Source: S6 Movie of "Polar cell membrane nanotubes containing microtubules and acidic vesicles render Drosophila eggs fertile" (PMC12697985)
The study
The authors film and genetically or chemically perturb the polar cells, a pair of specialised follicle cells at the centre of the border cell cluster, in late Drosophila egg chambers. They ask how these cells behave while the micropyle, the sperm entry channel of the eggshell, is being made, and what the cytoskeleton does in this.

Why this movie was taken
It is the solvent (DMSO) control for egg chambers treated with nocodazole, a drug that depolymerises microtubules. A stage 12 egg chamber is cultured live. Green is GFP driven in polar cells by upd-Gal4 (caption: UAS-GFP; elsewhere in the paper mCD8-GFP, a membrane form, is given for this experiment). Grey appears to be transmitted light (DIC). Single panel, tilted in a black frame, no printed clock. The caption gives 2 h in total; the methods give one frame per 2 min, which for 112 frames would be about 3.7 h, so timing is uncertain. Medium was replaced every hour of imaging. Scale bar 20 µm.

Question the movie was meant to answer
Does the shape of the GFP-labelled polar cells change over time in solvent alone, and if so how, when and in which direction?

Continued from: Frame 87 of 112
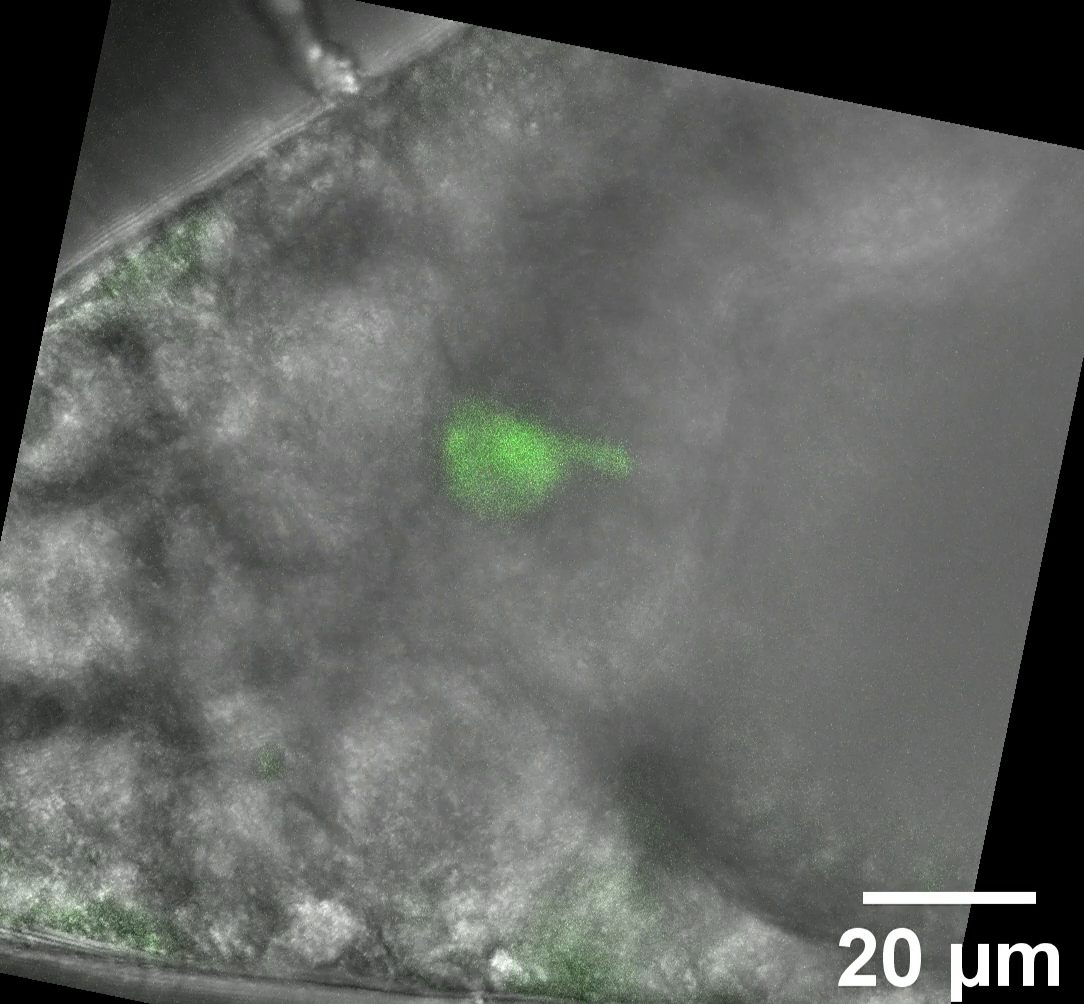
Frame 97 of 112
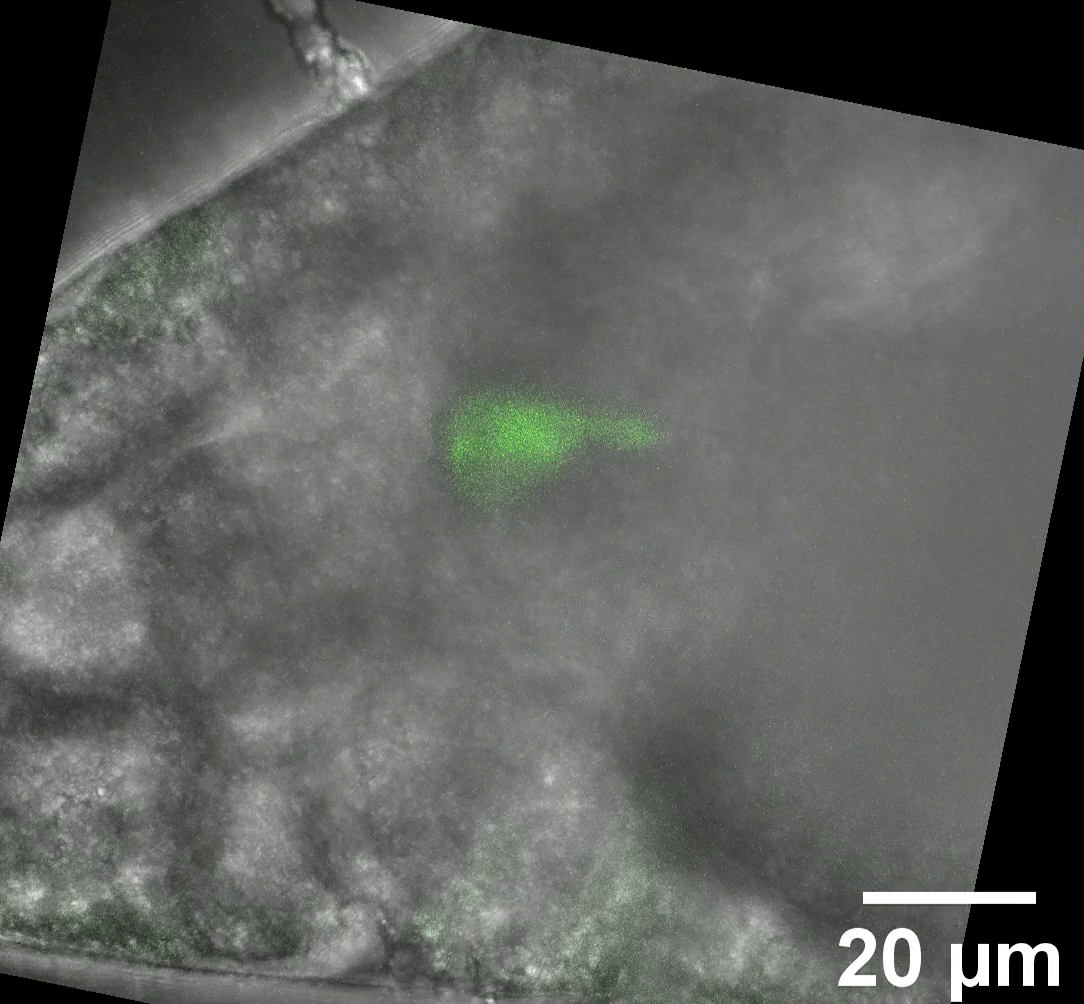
The polar cells now lengthen as the tip of their process moves forward and the rear stays almost fixed. The pair goes from about 22 to 24 to 25 µm, and nearby nurse cell remains shift by less than the tip. Roughly 1 µm of this appears between frames 89 and 90, when the whole field changes abruptly and the GFP outline enlarges, so that step is probably a new optical slice. The rest, about 1.5 µm, builds up slowly over the following frames and is better evidence of real elongation.

The shaft, now about 9 µm, accounts for only part of the gain. The body also changes from rounded to a wedge sloping into the shaft, about 13 to 14 µm wide. Cytoplasm and membrane are probably being drawn into the process, with cytoskeletal support, though a tilt toward the image plane remains possible. The oocyte front seems to move forward too, so the tip may be keeping pace with it.

The shaft swings back toward the body's axis, so the sideways angle noted at frame 87 was transient. One GFP-channel body among the nurse cell remains drops out at frame 90, with the same abrupt change, so it probably left focus. Oocyte contact cannot be judged because its boundary is blurred.

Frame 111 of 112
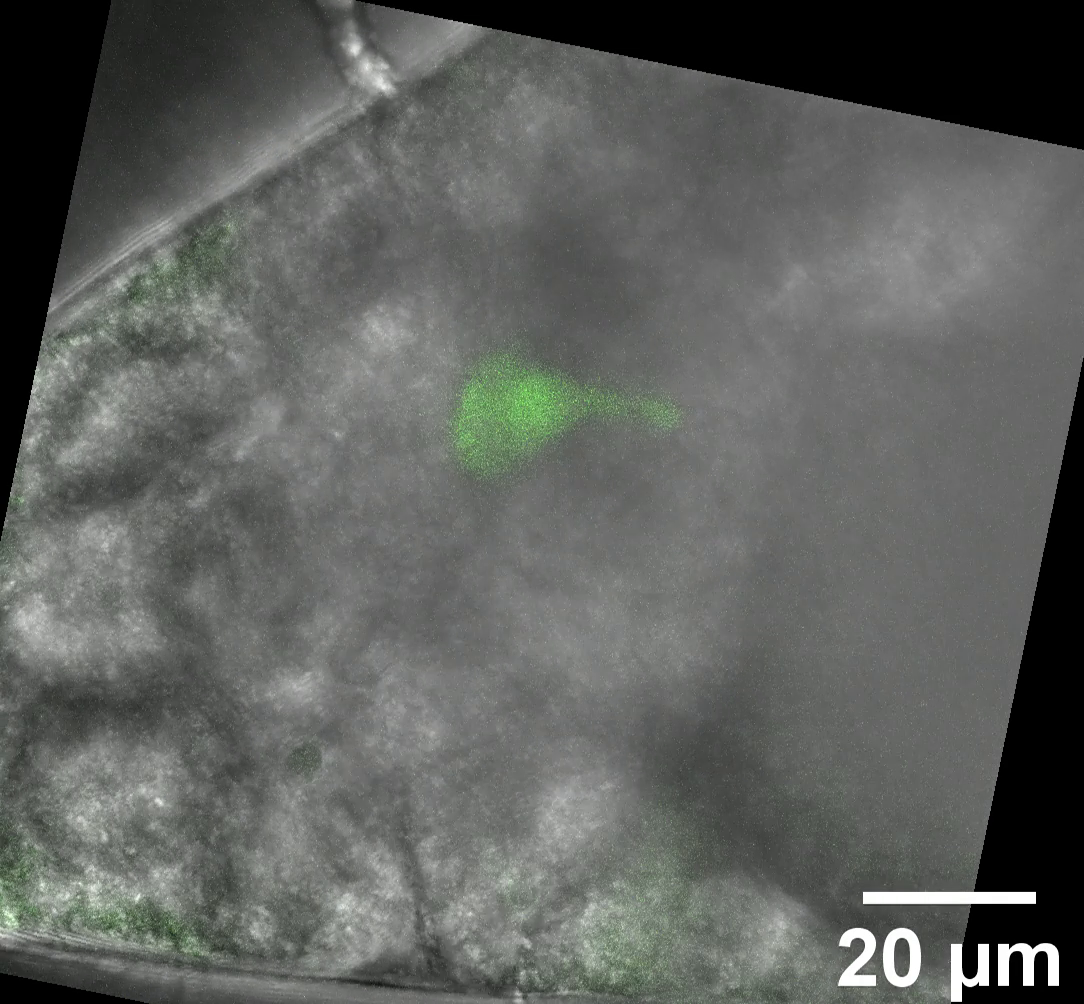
The polar cells extend their process further while its shaft stays slender and ends in a slightly brighter tip. The pair grows from about 24.5 to 26.5 µm rear to tip, mostly between frames 105 and 110, and the slender part lengthens from about 9 to 12 µm. The shaft gains more than the total because the wedge at its base draws back into a body now about 15 µm wide. The dimmer stretch of shaft about 5 µm behind the tip has recurred since about frame 77. Material may be gathered at the tip, or the shaft may dip out of focus there.

Tissue around the pair shifts about 1.5 to 3 µm toward the oocyte, as does the tip, while the pair's rear barely moves. Relative to its surroundings the tip therefore keeps pace and the rear lags, so the process is drawn out between them. Active growth and stretching by the moving oocyte front would both look like this, and tilt could contribute. A dark, weakly GFP-channel-positive body reappears among the nurse cell remains near where one was lost at frame 90, probably the same body coming back into focus.

Across the movie the pair has lengthened from about 17 to 26.5 µm toward the oocyte, unevenly, with about half of the gain by frame 87. Contact is still not visible.

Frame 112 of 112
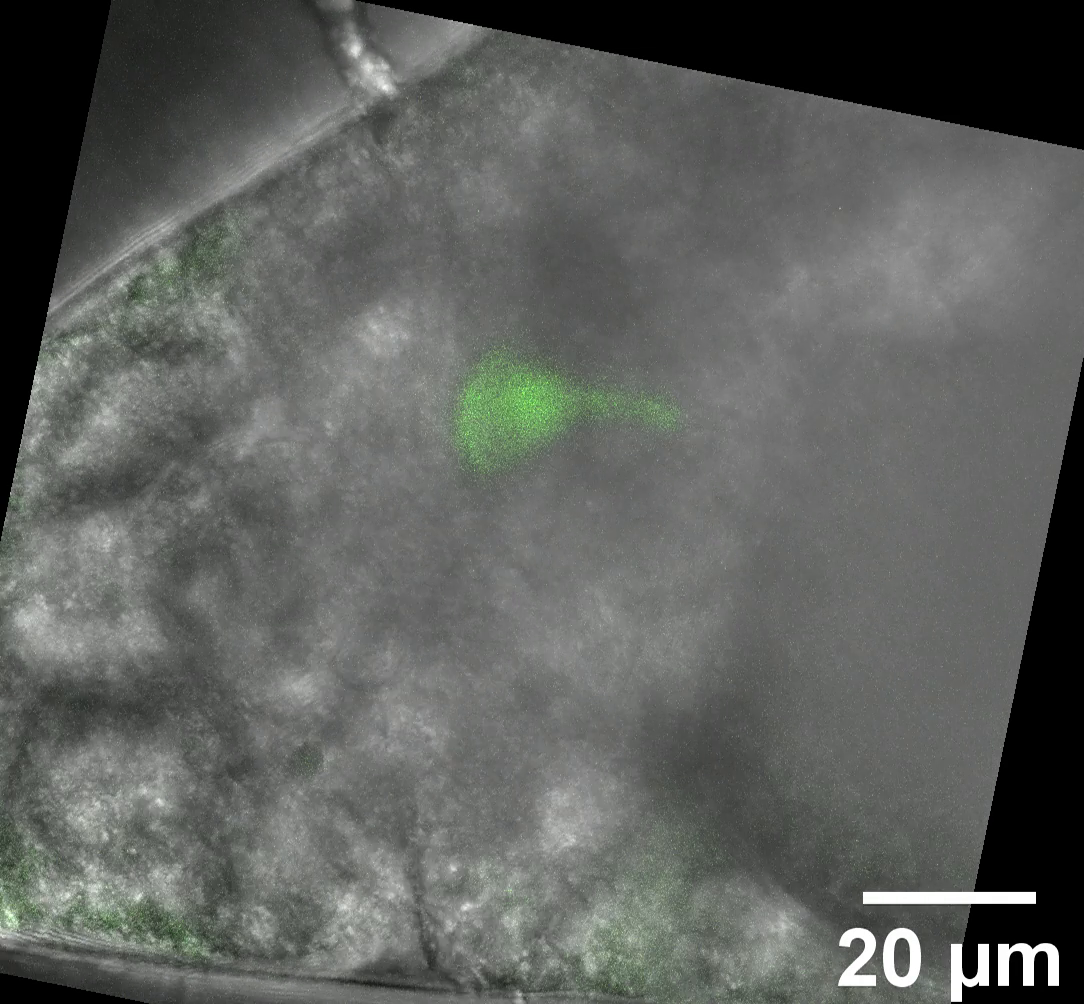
The polar cells hold the extended shape they reached at frame 111. The pair still spans about 26.5 µm from rear to tip and about 15 µm across, with its process aimed at the oocyte. The shaft's dimmer stretch behind a brighter end is a little less marked, but it is still there, so this pattern fluctuates without disappearing. Among the nurse cell remains, a cleft near the chamber edge sharpens while the dark, weakly GFP-channel-positive body softens, which fits a small focal or tissue shift.

In solvent alone, then, the polar cells keep a process throughout and finish longer toward the oocyte, through an early gain, a long stretch of slow change and a later gain. That is what would be expected if an intact cytoskeleton supports extension, but only comparison with nocodazole can test whether microtubules are required. Tilt could still account for part of the gain, and oocyte contact was never demonstrated.

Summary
The polar cells sit between the nurse cell remains and the oocyte, where border cells, polar cells and some centripetal cells are known to build the micropyle (PMC10693066). Their process is thought to keep its channel open. Filaments are unlabelled, so cytoskeletal support is inferred.

Times are uncertain: the first value assumes 2 min per frame, the second 2 h in total. The companion nocodazole movies hold 62 to 64 frames for the same stated 2 h, which fits 2 min per frame, so the longer reading is likelier here. At the start the pair spans about 17 µm, with a short process of 4–5 µm already aimed at the oocyte. It lengthens gradually to 19–20 µm by frame 17 (32 or 17 min). From about frame 20 (38 or 20 min) a faint strand runs ahead of the thick process, up to about 10 µm, and persists until about frame 65 (128 or 69 min). The thick part gains only about 1–1.5 µm, mainly at frames 45–50, and is near 21 µm at frame 79 (156 or 84 min), while the body stretches, broadens and rounds. From about frame 84 (166 or 90 min) the tip moves forward while the rear increasingly lags, giving about 26.5 µm, including a 12 µm shaft, at frames 111–112 (about 220 or 120 min). Probable nuclei stay rearward while visible. Contact with the oocyte is never demonstrated.

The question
Yes: in solvent alone, the polar cells change from a rounded, short-beaked pair to a body with a long, slender process directed at the oocyte. Projected length rises from about 17 to 26.5 µm, while body width fluctuates and ends near 15 µm. The change is uneven: an early gain of 2–3 µm by frame 17, near-maintenance with a small step at frames 45–50, then 4–5 µm after frame 84. About half the gain precedes frame 87. Roughly 1 µm of the late gain, at frames 89–90, coincides with an abrupt change of the whole field and is probably optical.

From frame 41 on, the thick tip appears to stay roughly 10–11 µm from the oocyte front, which itself moves, although the front is blurred late on. The late lengthening is thus the tip keeping pace with the front while the rear lags. Growth and passive stretching would look alike.

The movie answers the direction and overall change clearly, but rate and onset only partly, because timing is uncertain and saturation, defocus and tilt affect length. It is one chamber, and without the nocodazole comparison it cannot show that extension needs microtubules.

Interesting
1. A faint strand, barely visible in single frames, continues ahead of the thick process from about frame 20 to 65 and nearly spans the gap to the oocyte front at frames 41–63. A thin protrusion may be laid down first and thicken later, or anchor the tip. That it exists is fairly certain. Its role, and whether it withdrew or left focus, is not. Volumetric imaging of membrane, actin and microtubules would test this.

2. From frame 41 to 112 the pair moves roughly 12 µm at its tip and 15 µm at its body across its process axis, while the nearby chamber edge and a GFP-channel body, if it is the same one, shift much less that way. Nurse cell regression may displace the polar cells, or the chamber may roll. The relative shift is fairly certain, its cause is not. Fiducials in 3D, and blocking nurse cell clearance, would separate these.

3. At frames 33–41 the process lies closer to the brighter cell, while its partner tapers sideways. One cell may supply most of the process. Confidence is low because tilt could hide the other's share. Labelling the two cells differently would test this.

